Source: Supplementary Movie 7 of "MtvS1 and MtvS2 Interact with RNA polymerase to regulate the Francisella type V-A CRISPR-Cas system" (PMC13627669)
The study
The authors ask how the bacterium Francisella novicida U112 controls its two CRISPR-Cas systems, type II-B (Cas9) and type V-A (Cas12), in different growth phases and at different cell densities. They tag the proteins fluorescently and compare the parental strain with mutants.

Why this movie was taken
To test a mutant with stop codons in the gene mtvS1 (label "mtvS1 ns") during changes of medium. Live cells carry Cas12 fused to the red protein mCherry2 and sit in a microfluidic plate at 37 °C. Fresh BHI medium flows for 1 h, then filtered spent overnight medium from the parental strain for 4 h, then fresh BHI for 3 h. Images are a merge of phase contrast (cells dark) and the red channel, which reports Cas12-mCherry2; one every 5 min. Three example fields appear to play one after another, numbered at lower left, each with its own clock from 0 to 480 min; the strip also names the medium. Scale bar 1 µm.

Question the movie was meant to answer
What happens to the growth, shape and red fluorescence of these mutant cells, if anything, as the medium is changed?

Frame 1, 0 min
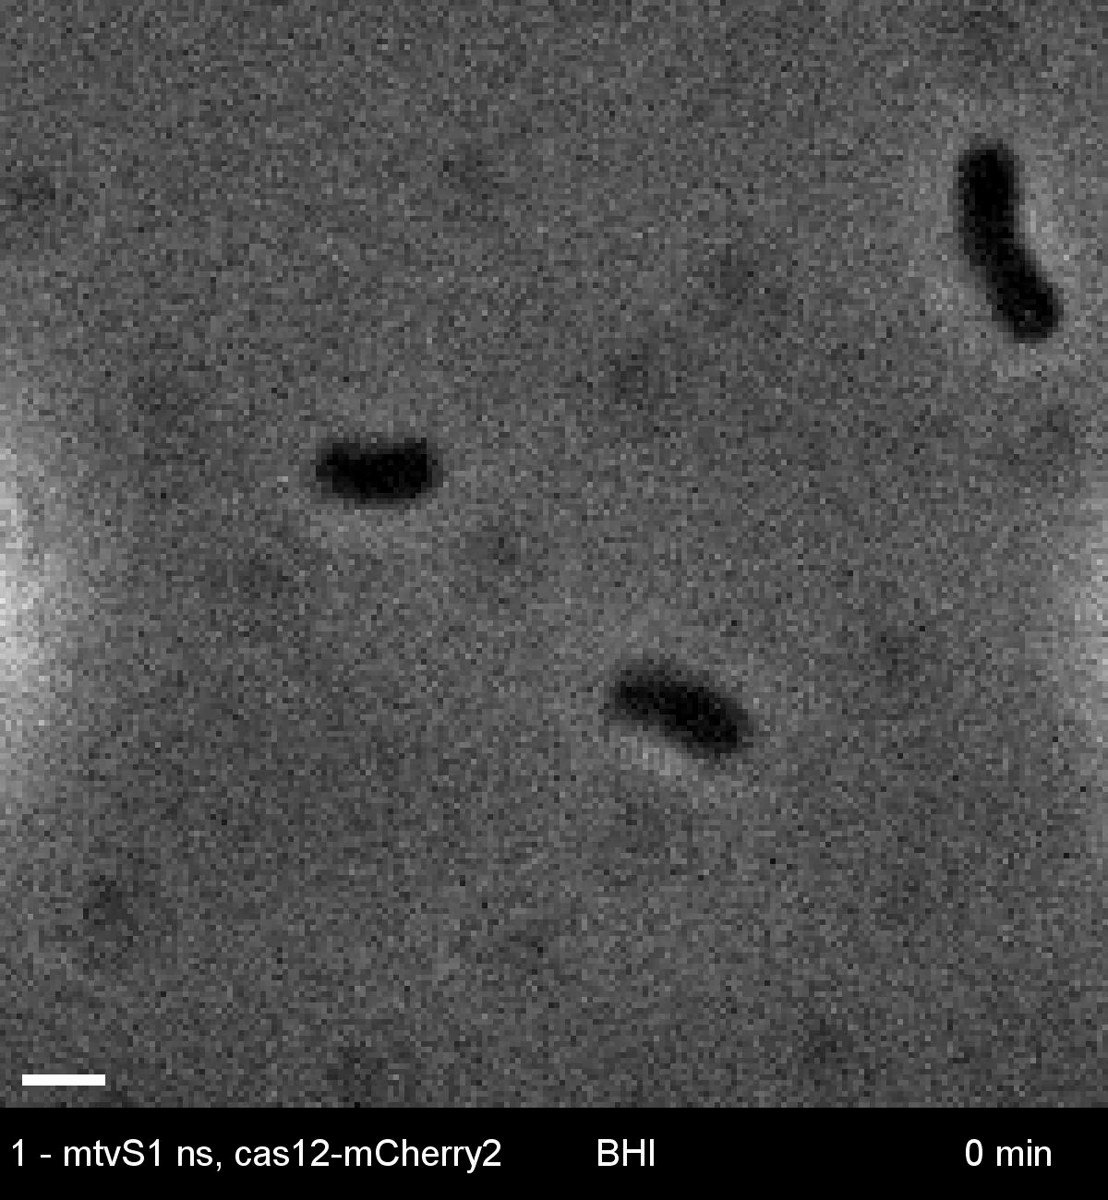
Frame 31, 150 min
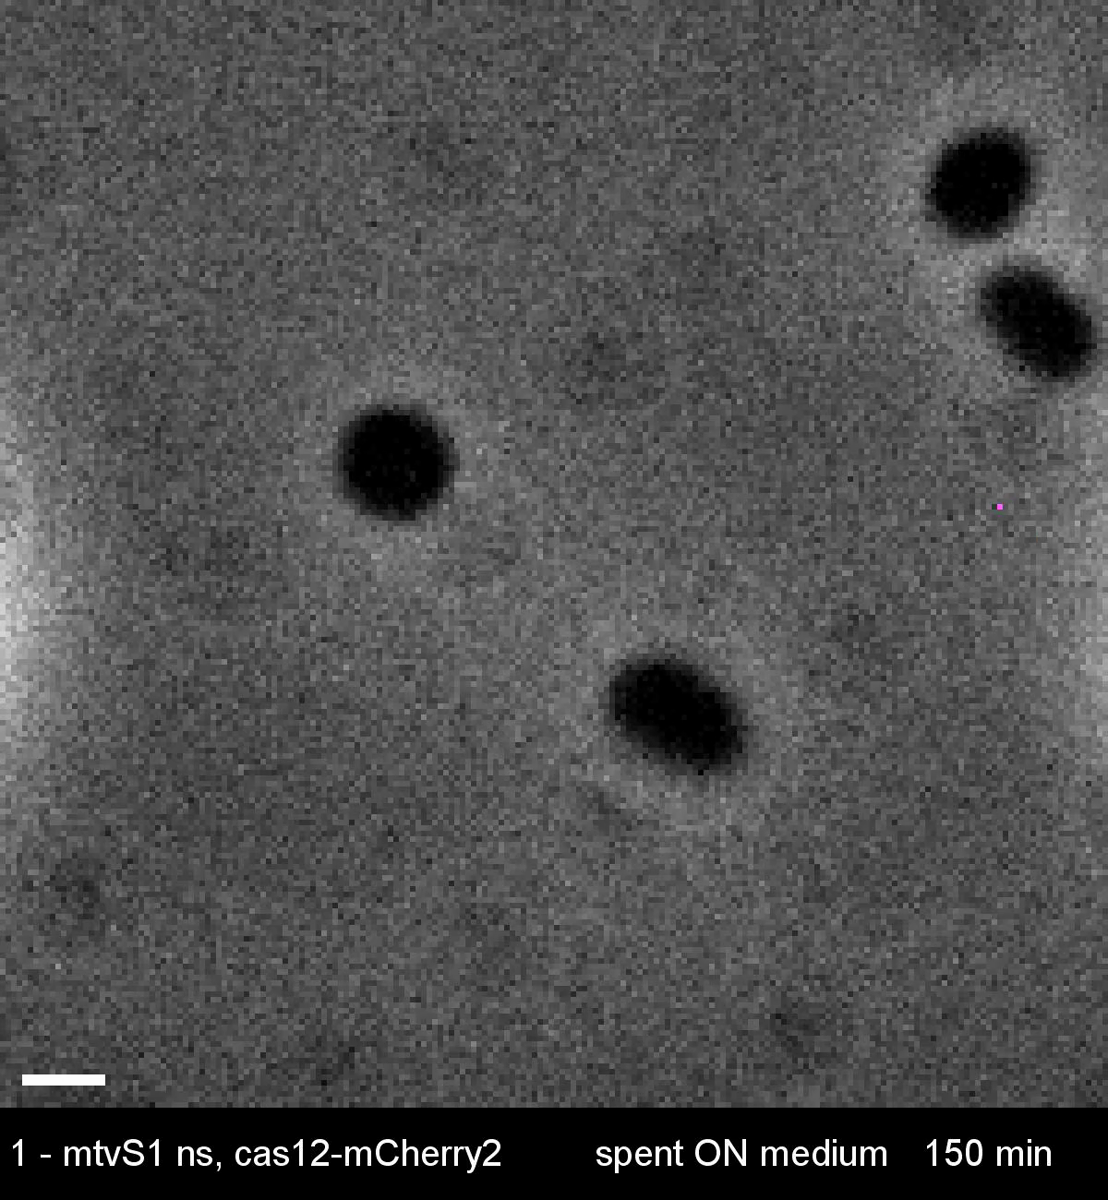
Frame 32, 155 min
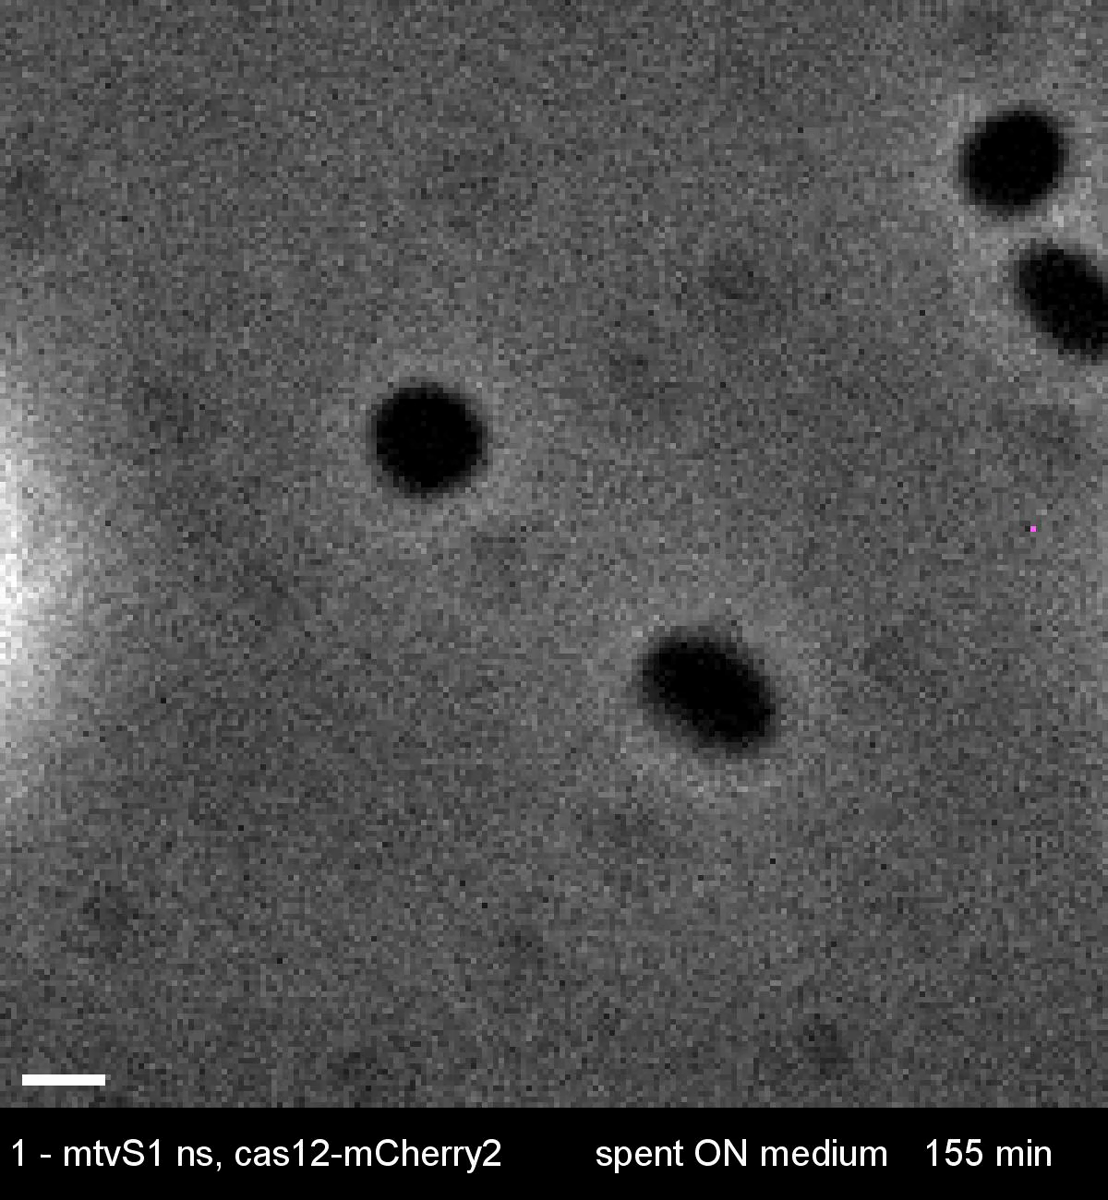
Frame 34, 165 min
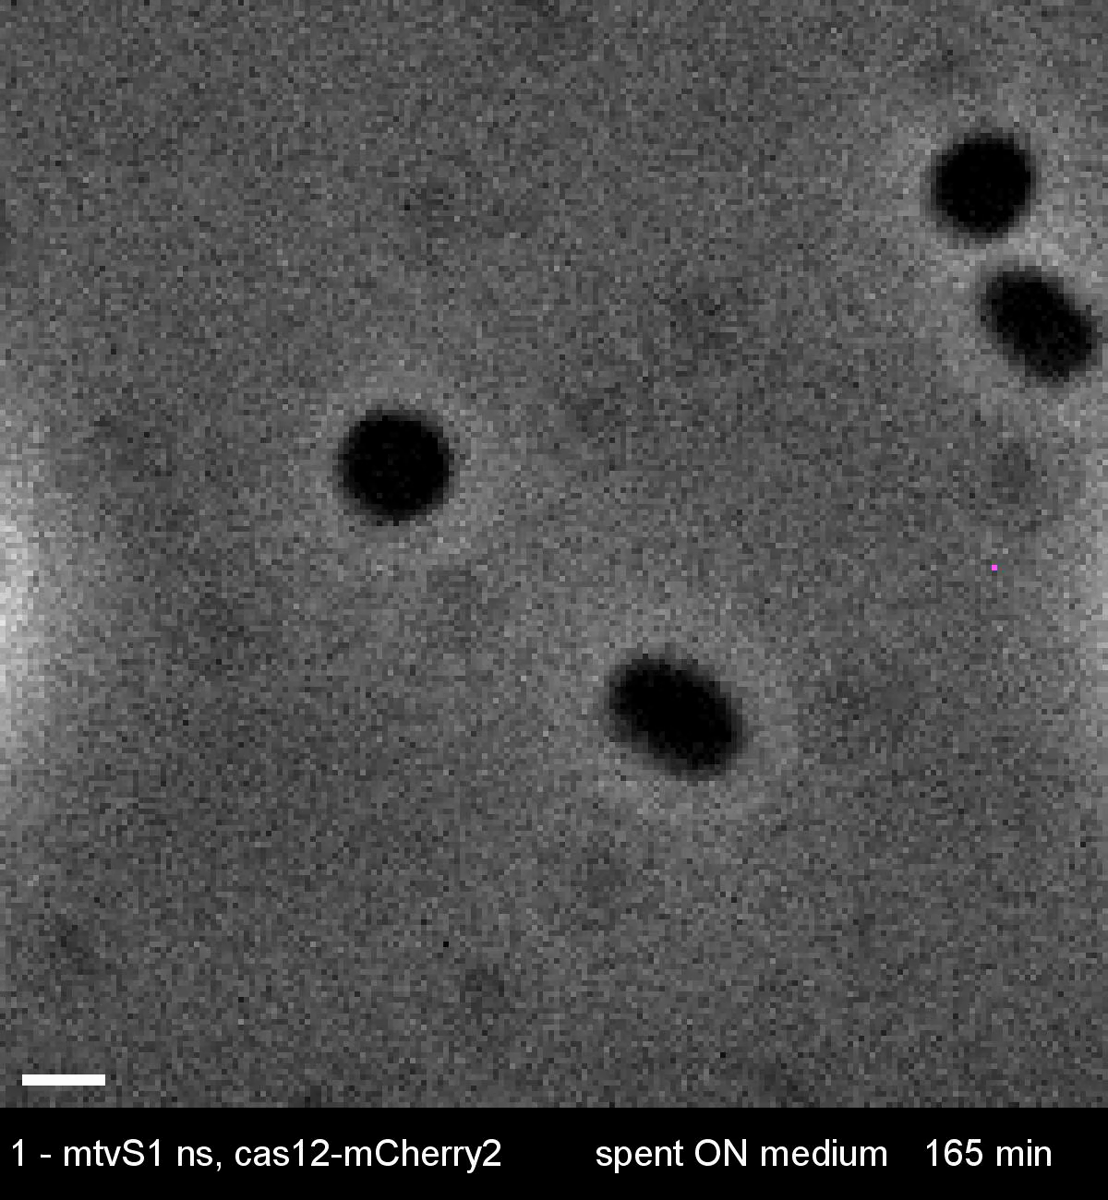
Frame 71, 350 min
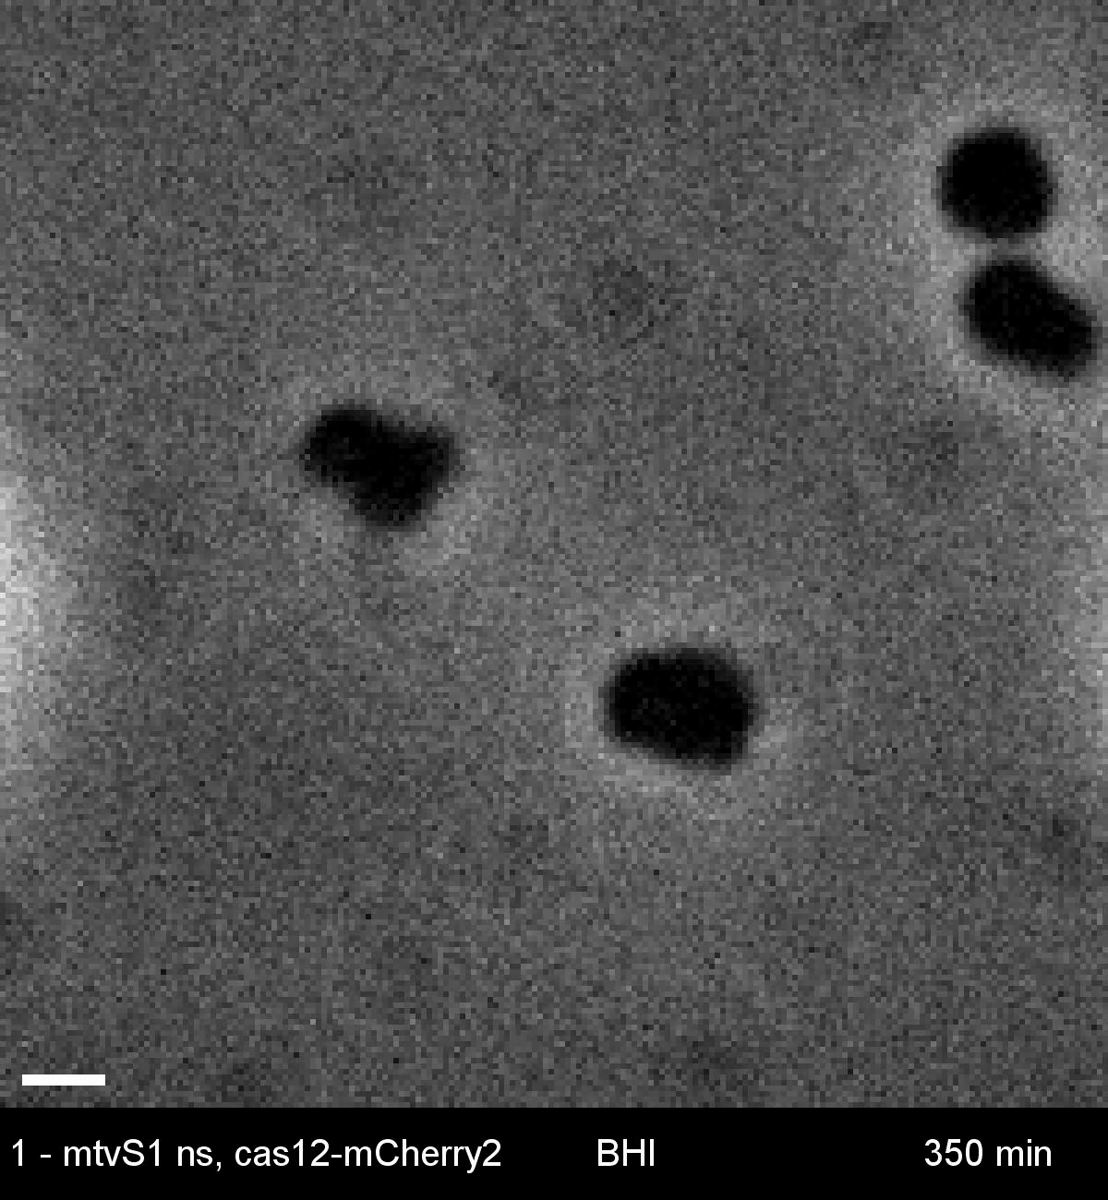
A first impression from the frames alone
Rod shape collapses within one 5-min interval on entry to spent medium, then rounds slowly for hours without lysis. Seen: between 60 and 65 min cells in all three fields shorten and widen with little change in outline area. Residual ovals then keep rounding, until about 290 min in field 1 and about 225-255 min in field 2. Inference: there may be two processes, a sudden loss of wall resistance to turgor followed by slow wall relaxation or remodelling. The first step is too fast for growth-dependent remodelling. A secreted wall-active factor, pH or an osmotic step could each cause it, and the response does not need mtvS1.

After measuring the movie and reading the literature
Spent medium abruptly widens mutant rods
In the one mutant movie, rods in 3 of 3 fields became shorter and wider between two pictures nominally 5 minutes apart on meeting medium used by an old culture, while parental rods rounded mostly over 1 to 3 hours; whether the mutation, the batch or the run makes the difference is untested.

What is missing comes first. No movie shows a complemented mutant, the mutant in heated spent medium, or both strains in one run; pH, osmolarity, turgor and wall were not measured. Cause and mechanism are therefore untested.

F. novicida rods become round in stationary phase. The source paper already reports that spent medium rounds growing rods, that fresh medium reverses this, that the mtvS1 mutant rounds too, and that heating abolishes the activity. Only the time course is left as new.

The observation is there in 3 of 3 fields of Movie 7. Between the frames marked 60 and 65 min, mean width rises from 0.64 to 0.85, 0.62 to 0.79 and 0.65 to 0.82 um. About 10 cells are involved by eye, 7 of them clean; the numbers are field means. At the middle threshold the steps to 70 min are 86, 76 and 43 % of all widening, but field 3 falls to 11 % at a loose threshold. Area is nearly constant only in fields 1 and 2 at the middle threshold; field 3 gains 10-28 %, and field 1 reads +35 % at the loose one. Volume rises 34 % in field 2, the one field with a stable object count. Slow rounding follows, clearly in field 1 and little in field 2. No cell vanishes, but about 4 of 10 stay round and undivided after fresh medium returns.

Other movies narrow the meaning. Rounding occurs in 2 of 2 parental spent-medium movies, but the large step in 0 of their 6 fields. One field of Movie 5 has a smaller step a frame later (+13.8 %); its other two do not exceed the 5-9 % rebound in constant-BHI Movie 4. Movie 6 has no early step at all, although fields 1 and 2 began as wide as Movie 7, which speaks against starting width as the cause. Since two parental movies differ, batch or run remains as likely as the mutation or more so, despite altered envelope transcripts in the mutant.

Heated spent medium gives no lasting rounding in 3 of 3 parental fields, yet growth slows. This makes starvation or osmolarity poor sole causes there; one heated field does widen briefly. A protein, a volatile or pH remains.

The clock is also uncertain: a one-frame loss of red background at 65 min in Movies 5 and 6 suggests imaging restarted, which Movie 7 is too dark to test.

Wall yielding is my inference, at about 50 %. Rounding by wall enzymes is known in Bdellovibrio prey. The decisive test is mutant, complemented and parental cells in one plate with one batch, heated and unheated, imaged every few seconds.

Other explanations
1. mtvS1 mutation makes the envelope yield faster. For: 3 of 3 mutant fields against 0 of 6 parental fields; envelope-biogenesis transcripts lower in the mutant in exponential phase. Against: one mutant movie, no complementation; Movies 5 and 6, both parental, also differ. About 30 %; not excluded.
2. Batch or run difference in medium, exchange or cell state. For: parental movies differ; Movie 7 cells were wider beforehand (0.60-0.65 um) than Movie 5 (0.49-0.62) or the same mutant in Movie 4 (0.49-0.55). Against starting width as the cause: Movie 6 fields 1-2 were just as wide (0.60-0.62) yet show no step. About 55 %.
3. Hypo-osmotic step. Against: no lasting rounding in heated medium, parental only. For: Movie 8 field 2 widens transiently. As sole cause about 7 %; for the first step in the mutant alone it is untested.
4. pH or a volatile lost on heating. Untested; about 20 % as the heat-sensitive component.
5. Flow, focus or imaging event at the switch. Part real: Movie 4 in constant BHI reads 1-6 % narrower at 65 and 5-9 % wider at 70 min. Movie 7 fields 1-2 exceed this, come one frame earlier and last 4 h; field 3 (7.5-15.8 %) overlaps it in size. Under 5 % for the whole effect.

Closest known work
Nearest: PMC13627669 (source, passages opened). Same rounding, reversal, presence in the mutant and heat sensitivity. Left as new: only the time course, that is, one abrupt step in the mutant movie and its absence in 6 of 6 parental fields.
PMC10127604 (passages opened): Bdellovibrio rounds rod-shaped prey with wall enzymes. Same kind of rod-to-sphere change; different agent and setting.
PMC9877522 (passages opened): Francisella ldcA mutant of LVS is smaller and rounder. Links wall enzymes to shape; genetic and steady-state.
PMC6587636 (passages opened): F. novicida slt mutant misshapen at pH 6.2, partly restored at pH 7; wild type a mixture of bacilli and cocci at both. No spent medium or kinetics.
Abstract only, not opened: PMC5903032, PMC12153307, PMC13270295. The recalled Vibrio cholerae D-amino-acid work could not be opened and is not used.

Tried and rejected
Splice or repeated frame: no cut at frames 13-14; large jumps only at field changes 98 and 195. Shrinkage: not supported by volume, cleanest in field 2, though field 1 surface falls. Constant area as a general claim: dropped (field 3, and field 1 at threshold 0.65). My earlier statement that Movie 5 shows a clear small step in two fields: withdrawn; only field 2 exceeds Movie 4. My earlier wording that every followed rod collapsed: withdrawn; I measured field means. Starting width as the cause: weakened by Movie 6. Mean aspect ratio in Movies 4, 6, 8: too noisy from divisions and merged cells. Exact 5-min duration: not accepted.

